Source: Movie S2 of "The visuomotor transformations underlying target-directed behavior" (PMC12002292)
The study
The authors show simple moving visual stimuli to head-fixed zebrafish larvae, record their behaviour and, in other experiments, image brain activity, to study how visual information is turned into behaviour.

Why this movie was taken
It is part of the basic description of responses to a "sweep" stimulus, a dark disk 15° in diameter moving horizontally at 60°/s on a red background. In this assay a larva 6 or 7 days post-fertilization is mounted 1 cm from a screen. Genotype is not stated for this movie. Middle panel: the larva filmed from the side at 100 frames per second to record the heart; no fluorescent marker is mentioned and no structure is labelled. Top panel: red field, apparently the stimulus display. Bottom panel: heart rate per minute, plotted in full throughout, with the horizontal axis from 0 to 10 (probably seconds). The red vertical line appears to mark current time; pink shading from 3 to 7 is probably the stimulus period. In the paper, heart rate is calculated from intensity peaks of rhythmically changing pixels. Many frames are repeats. No scale bar.

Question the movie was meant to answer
Does the larva's heart rate change when the disk is presented, and if so, how and when?

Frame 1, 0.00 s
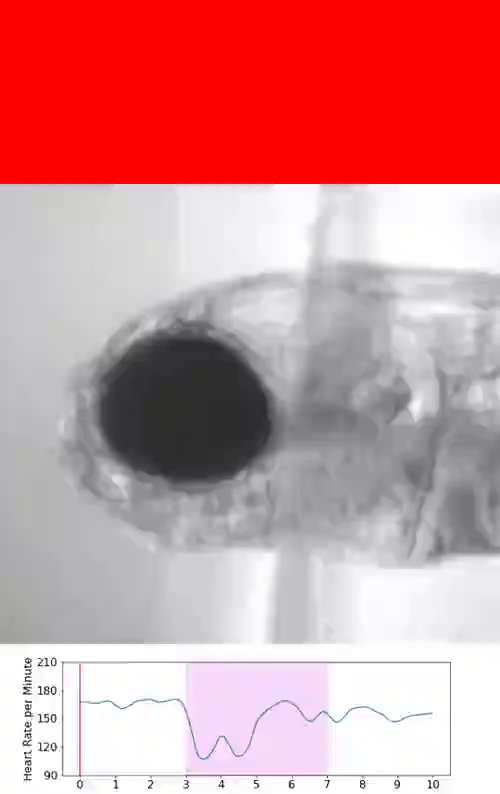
The larva is at rest before the stimulus, its heart beating at about 168 per minute (2.8 beats per second) while the display is a plain field with no disk. Transmitted light shows the head from the side. The eye is opaque, mostly because of melanin in the retinal pigment epithelium, and the surrounding tissue is clear enough to film the heart without a label. The heart is unmarked here. It probably lies low in the body behind the eye, where darker tissue meets curved boundaries, but a single still cannot show contraction.

In zebrafish generally, the two-chambered heart is driven by pacemaker cells near the inflow to the atrium. By this age, vagal acetylcholine can slow them and adrenergic input can speed them up. Retinal ganglion cells carry visual motion mainly to the optic tectum, and hindbrain circuits can pass a threat or orienting signal to the vagal motor neurons.

The experiment asks whether a sweeping disk engages that visual-to-cardiac route. The trace holds between about 160 and 170 before 3 s, a steady baseline. Since it is plotted in full, it already shows a fall to about 108 around the start of the shaded period; a drop that fast would favour neural over hormonal control.

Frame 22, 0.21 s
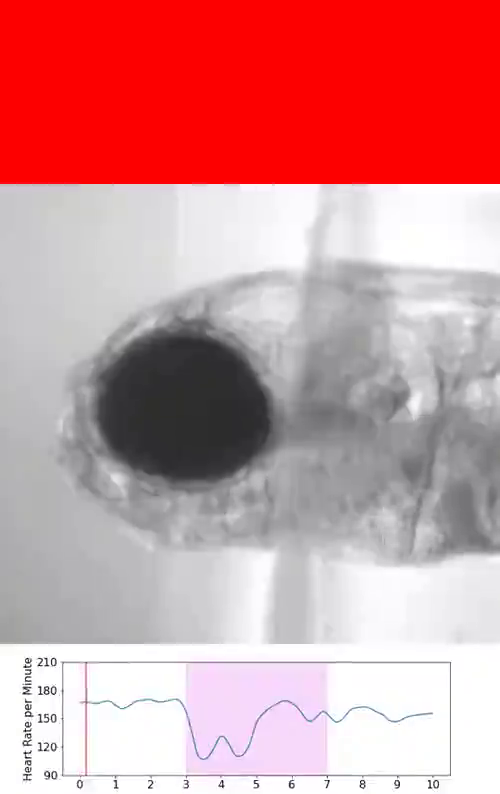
The heart is probably launching a resting beat. The clear local change is low in the body, where pale tissue on both sides of the thin oblique line behind the head rearranges from about 0.14 s and becomes a mottled patch by 0.21 s, its rear part bulging toward the dark organ behind. That narrows the heart's position to this ventral pocket. The line itself keeps its shape while tissue moves on either side, so it is probably a more superficial structure lying across the heart in side view; a likely candidate is the cleithrum, the shoulder-girdle bone at the base of the pectoral fin.

At about 168 beats per minute one cycle lasts roughly 0.36 s, so this interval covers a little over half a beat, enough for a chamber to go from filling to emptying. Blood and muscle would then shift within the light path, producing the rhythmic pixel changes used to calculate rate.

I can't assign atrium or ventricle, or systole or diastole, and the whole head is still sharpening through compression, so the start of this beat is poorly timed. No disk has appeared and the plotted rate is flat here, so this movement reflects ongoing pacemaker drive, not a visual response.

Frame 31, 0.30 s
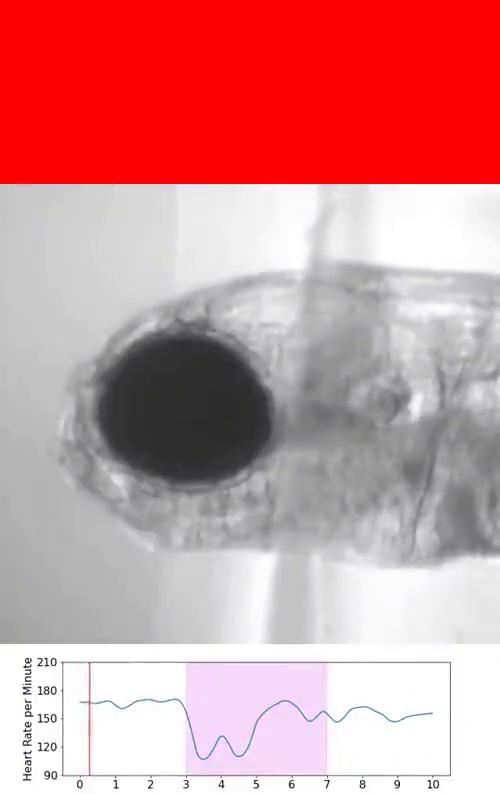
The heart is moving through the next phase of the same resting beat. Behind the oblique line, the pale strip that bulged by 0.21 s shrinks from about 0.25 s as darker tissue returns, while the mottled tissue in front of the line goes through a second, separate rearrangement that peaks near 0.30 s. The eye and head outline stay put, so this is local movement rather than a body twitch.

Two movements about 0.1 s apart within one beat fit a two-chambered heart, in which the atrium contracts first and the ventricle follows after a conduction delay. That is an inference from the order, because the chamber walls can't be traced. Dark tissue returning behind the line could be a chamber refilling with light-absorbing blood or the neighbouring organ being released as the chamber relaxes.

A full repeat is still needed to confirm the rhythm. The display remains blank and the plotted rate stays near 168 per minute, so this is still baseline pacemaking.

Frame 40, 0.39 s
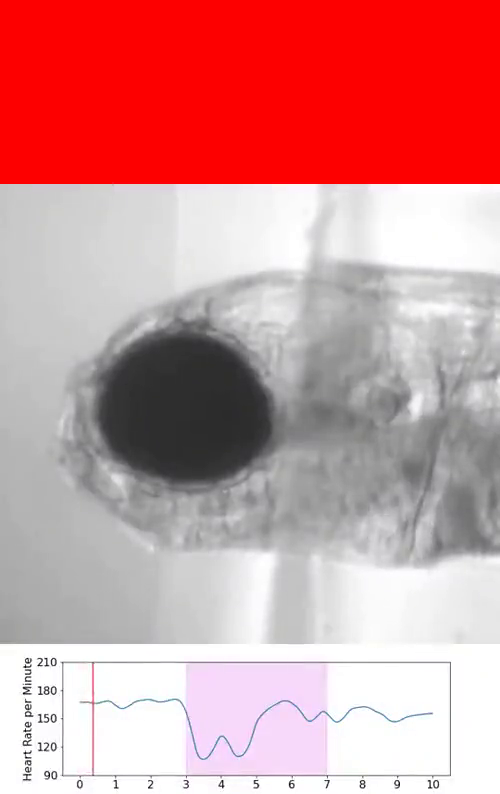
The heart is finishing one resting cycle, probably with its chambers refilling before the next beat. The pale strip behind the oblique line reaches its darkest near 0.36–0.39 s, and the second movement in front of it dies away, while the eye and the oblique line hold still. The small round body behind the eye, about a fifth of the eye's width, also stays still; it is probably an otolith inside the inner ear.

Timing supports this reading. At about 168 beats per minute, the beat that began near 0.14 s should be followed by another at about 0.50 s, so no new contraction is due here. Quiet refilling between contractions is the phase a pacemaker lengthens when it slows.

The time marker advances roughly in step with the movie, supporting a plot axis in seconds. The display is still blank and the plotted rate flat, so nothing here suggests a visual response.

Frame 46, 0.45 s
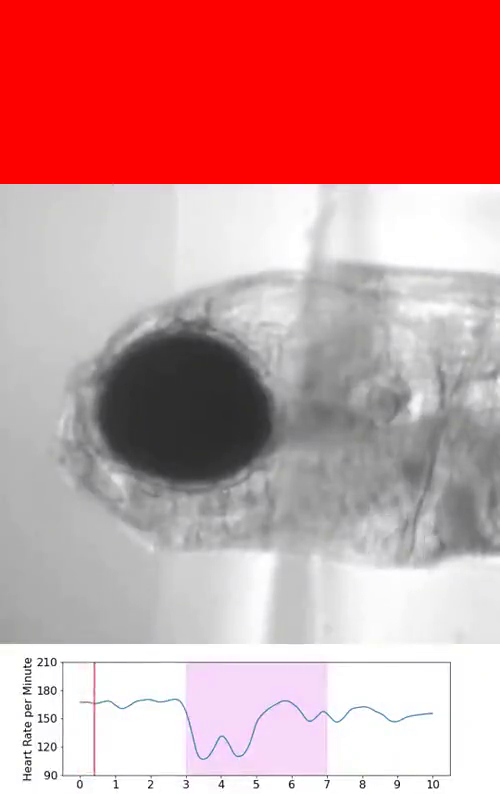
The heart is reaching the end of its filling phase, just before its next resting beat. The tissue behind the lower end of the oblique line starts to brighten again and, by 0.45 s, forms a rounder, mottled patch, repeating the lead-up to the first beat one cycle, about 0.36 s, earlier. The eye and the round body behind it stay still, so this is local cardiac movement rather than a twitch. It could be a chamber wall shifting or blood starting to leave the light path; the view doesn't separate these.

Cardiac movement on the tail side of the line again argues that the line lies superficial to the heart and is not the rear wall of its cavity.

The display remains blank and the plotted rate stays near 167 per minute, so the pacemaker is still at baseline.

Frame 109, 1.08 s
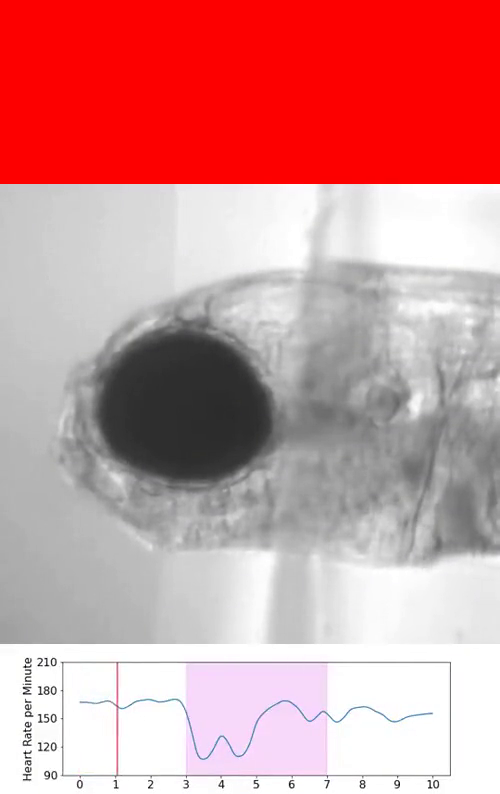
The heart keeps beating under resting pacemaker drive, and the beats can now be counted. Two sudden rearrangements of the ventral pocket, at 0.49 and 0.85 s, are 0.36 s apart, and each is followed about 0.1 s later by the second movement in the front part. By 1.08 s the tissue is back in the late-cycle state it held near 0.74 s, with the next beat not yet due. That interval matches the plotted rate of about 168 per minute, so the pocket does hold the beating heart. The paired movements fit atrium then ventricle, though the chamber walls remain indistinct.

The plotted rate slips from about 168 to 163 per minute near 1 s while the display remains blank. That small dip is therefore not a response to the disk. It could reflect slight fluctuation in vagal tone or uncertainty in timing beats, since it amounts to only about one camera frame per cycle, and it sets a noise level against which the much deeper later fall must be judged.

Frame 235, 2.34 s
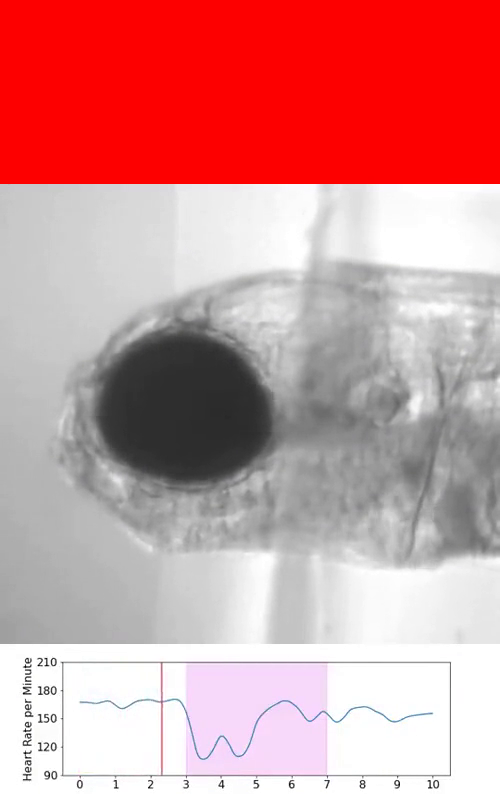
The pacemaker returns to its resting pace before any disk appears, so the dip near 1.2 s was a brief baseline wobble. The heart beats at 1.22, 1.58, 1.93 and 2.29 s, intervals of about 0.36 s, and the plotted rate climbs from about 161 to 170 per minute by about 1.9 s. The whole wobble is a difference of about two frames per beat at 100 frames per second. Small changes in vagal tone could produce it, but so could error in timing the intensity peaks. The later plotted fall to about 108 would stretch each cycle to about 0.56 s, far beyond this noise.

Every beat keeps its two-part form, a sudden movement followed about 0.1 s later by a second one. If these are atrium and ventricle, conduction between them is steady at rest. The eye and head outline stay still, so no visible struggle accompanies the wobble.

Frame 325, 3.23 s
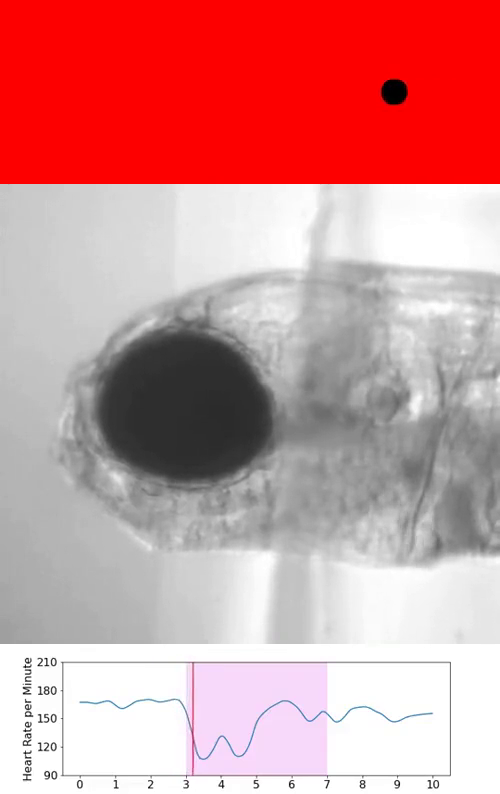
The disk appears at about 2.99 s and begins to move, but the heart has not yet missed its timing. Beats fall at 2.64 and 2.99 s, still about 0.35 s apart, and the second movement of the last beat follows on time, about 0.1 s later. By 3.23 s the ventral pocket looks as it does late in any resting cycle, with the next beat not due until about 3.35 s.

The plotted rate nevertheless falls from about 170 just before 3 s to between 120 and 130 per minute by 3.23 s. Rate is calculated from intervals between beats, so a long interval, interpolated or smoothed, lowers the curve before the late beat arrives. The downturn before 3 s is therefore not anticipation, and the curve can't give the latency.

If the disk acts through the vagus, acetylcholine could already be slowing the pacemaker's drift toward its next firing; in vertebrates generally it opens potassium channels in these cells and can delay the very next beat. Nothing visible here reports that yet. The head outline stays still, so the disk's arrival causes no startle movement.

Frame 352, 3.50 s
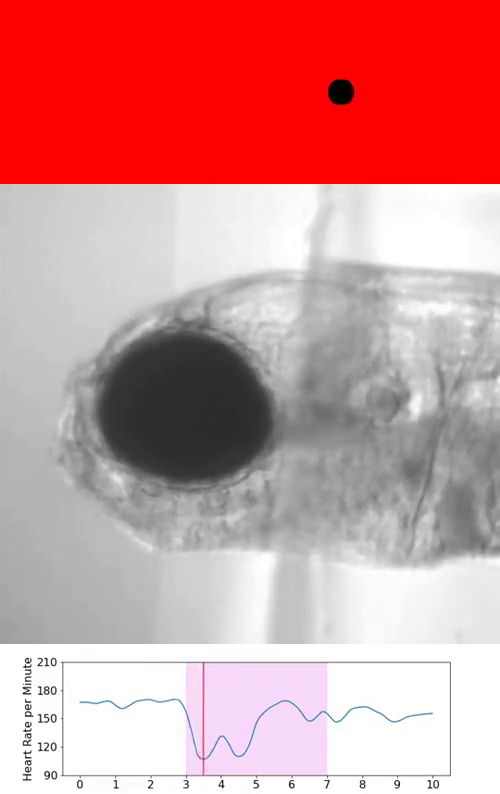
The heart misses its expected beat and pauses while the disk is still crossing. The next beat was due at about 3.35 s, but from about 3.33 s the ventral pocket goes nearly quiet, with roughly half its usual frame-to-frame movement, and by 3.50 s it still has not beaten, about 0.51 s after the last one. The pause comes after both movements of the previous beat have finished. It therefore looks like prolonged filling before the pacemaker fires again, rather than a beat that fails to pass from atrium to ventricle.

The first visible cardiac effect thus comes within about 0.35 s of the disk's appearance, at the first beat that could be delayed. This speed fits vagal acetylcholine acting on the pacemaker; withdrawal of adrenergic drive would usually act more slowly. The movie does not test either.

The plotted rate flattens near 107 per minute, about 37% below its pre-stimulus level, so this trough reflects a single long interval. The head outline stays still, so the pause has no visible struggle behind it. A commentary on this study describes the sweep response as freezing, with immobility and bradycardia [PMC12088435].

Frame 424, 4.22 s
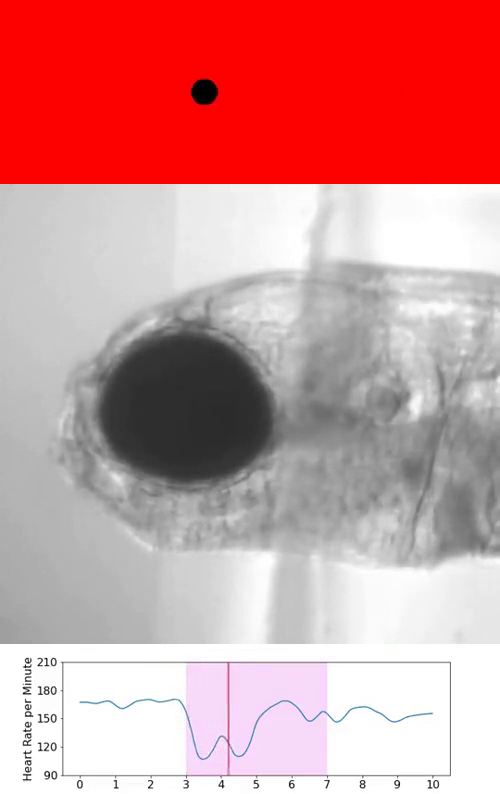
The paused heart fires again and then follows with a quicker beat, so the vagal brake is probably easing for one cycle rather than holding steady. The delayed beat comes at 3.59 s, 0.60 s after the previous one, equal to about 100 per minute. The next follows at 4.03 s, only 0.44 s later, about 136 per minute. Each still shows its second movement about 0.1 s after the first, so the slowing lies in when beats start, not in conduction between the two movements. By 4.22 s the following beat is not yet due even at the resting rate.

The plotted bump to about 131 per minute near 4.0 s is thus that single shorter interval. Bursts of vagal firing could alternate long and short intervals, because acetylcholine is cleared quickly at the pacemaker; extra filling during the pause, sensed through pressure or stretch, is another possibility.

The disk moves smoothly across the middle of the display, so no new onset explains the change. From about 3.6 s the eye's outline narrows by roughly 1% and its front edge shifts slightly back. This could be a small eye rotation; there is no struggle.

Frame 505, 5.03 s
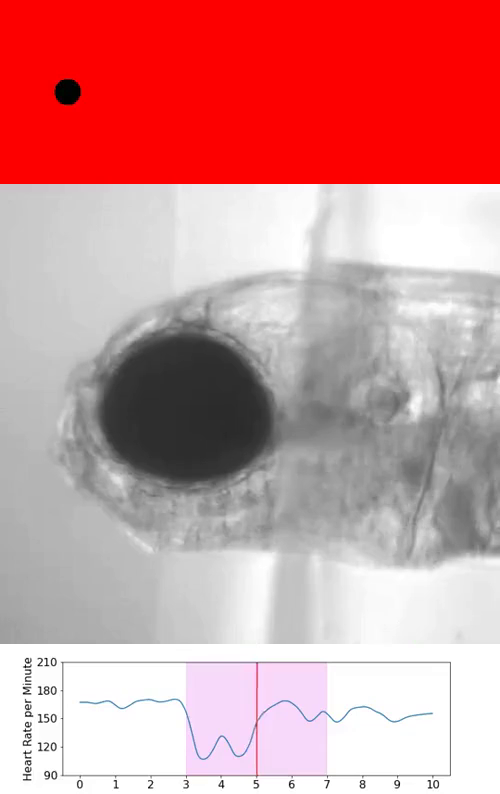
The heart pauses a second time and then speeds up, while the disk is still in view. No beat comes when one would be due near 4.4 s; the ventral pocket is nearly quiet from about 4.40 to 4.58 s, and the beat arrives at 4.61 s, 0.58 s after the last. The next follows at 5.03 s, 0.42 s later. The second plotted trough, about 110 per minute near 4.5 s, is therefore another single long interval, and the climb to roughly 147 by 5.03 s is the shorter one after it.

Long, shorter, long, shorter fits vagal firing in brief bursts, with acetylcholine broken down between them; a circulating hormone would usually act and wear off more slowly. A blood-pressure reflex to the first pause could also contribute.

The disk reaches the end of its path and reverses at about 4.99 s without disappearing. The heart had already released its second pause at 4.61 s, so the reversal can't have triggered recovery. The visual-to-vagal pathway may be adapting, or the disk may have left the part of the visual field that drives it best. The head shows no struggle.

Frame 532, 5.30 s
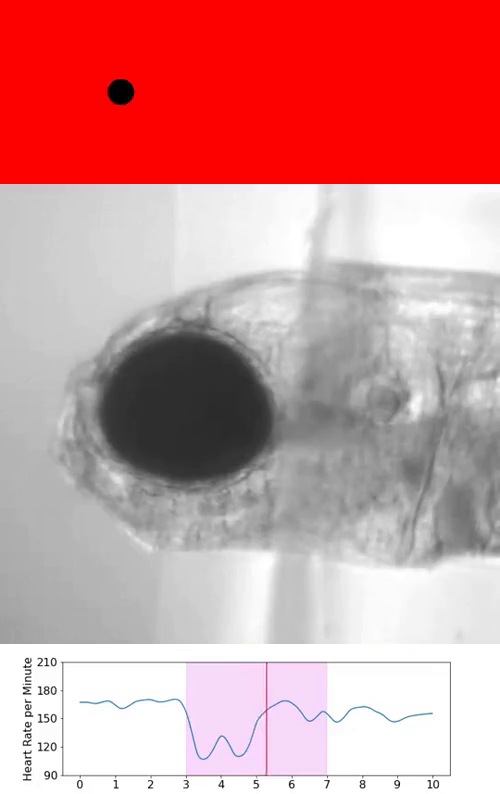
The pacemaker keeps regaining speed as the vagal brake probably wears off. This interval lies within one cycle: the beat begun at 5.03 s shows its second movement near 5.13 s, and no further beat is due before 5.30 s. The plotted rate rises from about 147 to 159 per minute, a beat of about 0.38 s, still slightly below the baseline near 168. The ventral pocket moves through its ordinary sequence with no pause, and the head outline stays still.

The disk is now moving back the way it came after its turn at 4.99 s. Reversal of motion is not followed here by renewed slowing, which may mean that the visual-to-vagal pathway is adapting, though the direction and position of the disk have also changed and could matter.

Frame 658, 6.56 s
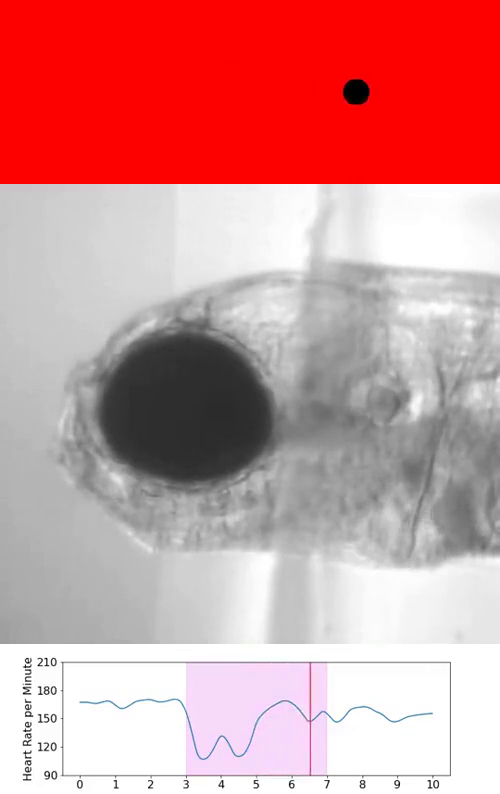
The pacemaker regains its resting pace, then slows mildly for one beat while the disk is still returning. Beats fall at 5.41, 5.76 and 6.12 s, about 0.36 s apart as before the stimulus, and the plotted rate reaches about 169 per minute by roughly 5.85 s. The next beat, at 6.53 s, comes after about 0.41 s, and the plotted rate dips to about 147. So the dip is one interval lengthened by about 0.05 s, against about 0.24 s for the first pause.

The disk crosses the middle of the display at about 5.99 s, just before this longer interval. It could therefore be a weak vagal response to the second pass, and its small size would fit adaptation of the visual-to-cardiac pathway. It may equally be fluctuating vagal tone or a pressure reflex settling after the large slowing; one trial can't separate these.

The second movement still follows each beat by about 0.1 s, so the coupling between the two movements is unchanged. The head outline stays still, so no visible struggle accompanies the dip.

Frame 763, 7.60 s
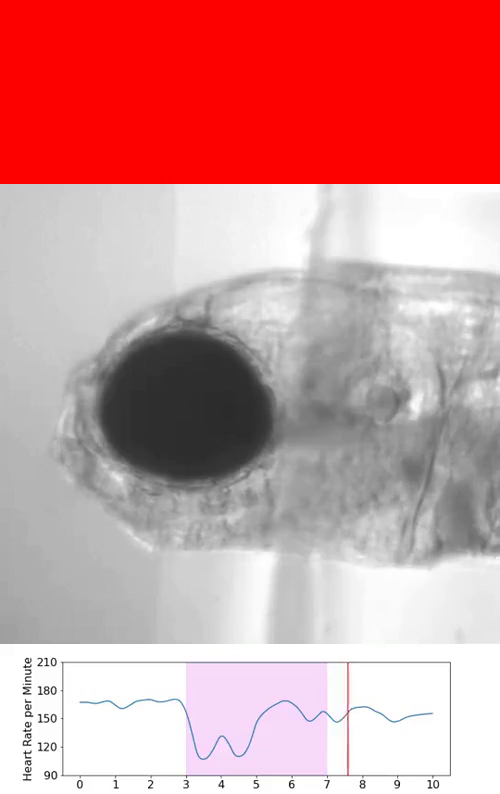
The heart wobbles just below its resting pace as the disk disappears, with no sign of renewed strong vagal braking. The plotted rate rises from about 147 to 157 per minute by 6.9 s, dips to about 146 near 7.3 s, then climbs to about 157 by 7.60 s. Beat periods shift between only about 0.38 and 0.41 s, roughly three camera frames.

The disk is still moving at 6.91 s and gone by 7.09 s, short of the display's edge, so it was probably switched off. The dip starts at about that moment, but it is no deeper than the one near 6.5 s, so I would not call it a response to the disk vanishing. Similar dips with and without a disk also weaken my suggestion that the 6.5 s dip was a response to the second pass. Vagal tone or a pressure reflex may be resettling, though beat-timing error contributes. The head and body outline show no struggle.

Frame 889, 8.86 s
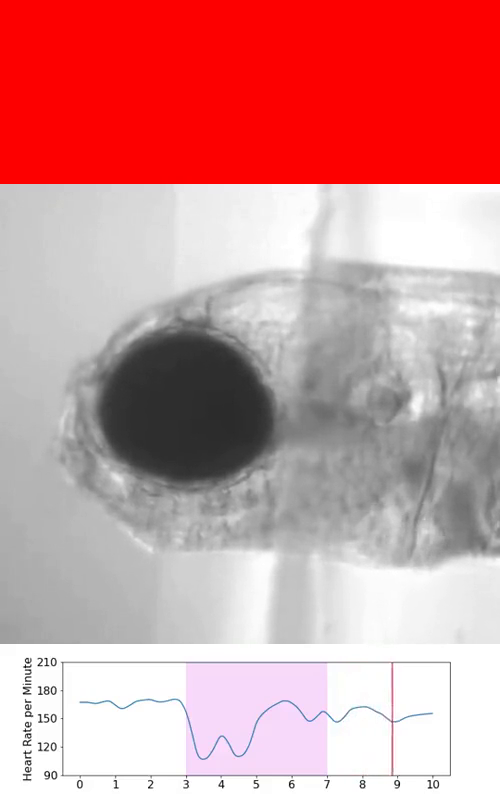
The heart drifts slowly up and back down with nothing on the display, so its pacemaker is fluctuating without any visible trigger. Beats fall at 7.70, 8.06, 8.44 and 8.84 s, intervals lengthening from about 0.36 to 0.40 s, and the plotted rate rises from about 157 to 163 per minute near 8.1 s, then sags to about 147 by 8.86 s. This change of about 0.04 s is spread over three beats, whereas the first pause added about 0.24 s within a single beat.

This is the third dip to about 147, and it comes nearly 2 s after the disk vanished, which further weakens any link between the 6.5 s dip and the second pass. The rate stays below its earlier baseline near 168, so some vagal tone may linger, or pressure reflexes may still be settling; one trial can't exclude spontaneous drift.

Each beat keeps its two-part form in the ventral pocket, and the body outline shows no struggle.

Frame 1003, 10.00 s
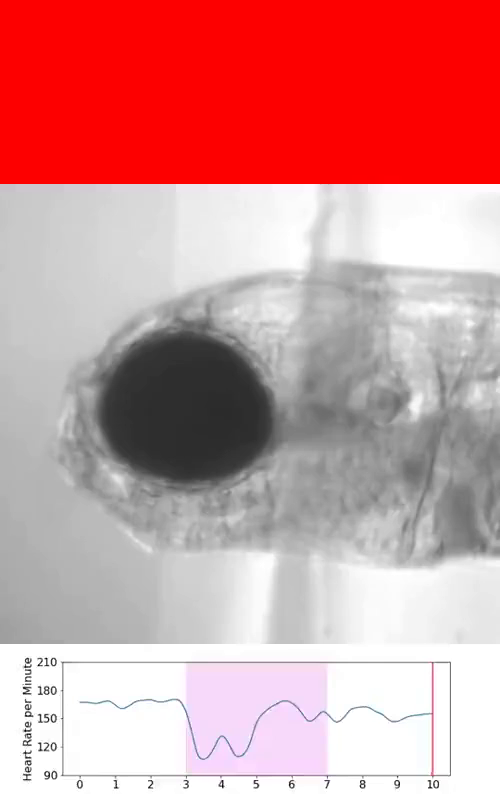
The heart settles and ends the trial slightly slower than it began, with no further sign of strong vagal braking. Beats at 9.24 and 9.63 s follow the one at 8.84 s by about 0.40 and 0.39 s, and the plotted rate climbs from about 147 to 153 per minute by 9.5 s, then levels near 155, against a beat of about 0.36 s at baseline. The head outline shows no struggle.

Since the disk vanished, the plotted rate has stayed between about 146 and 163. Lingering vagal tone or slow drift could explain the shortfall.

In this trial the disk's appearance is followed by two separate pauses, of about 0.60 and 0.58 s between beats, with a shorter interval between them, and the heart is back near its resting pace while the disk is still moving. Both movements of the beat persist throughout, so the pauses look like a slowed pacemaker rather than blocked conduction. That timing fits a transient visual-to-vagal response, but vagal involvement is inferred: only blocking muscarinic receptors or cutting the vagus would test it.

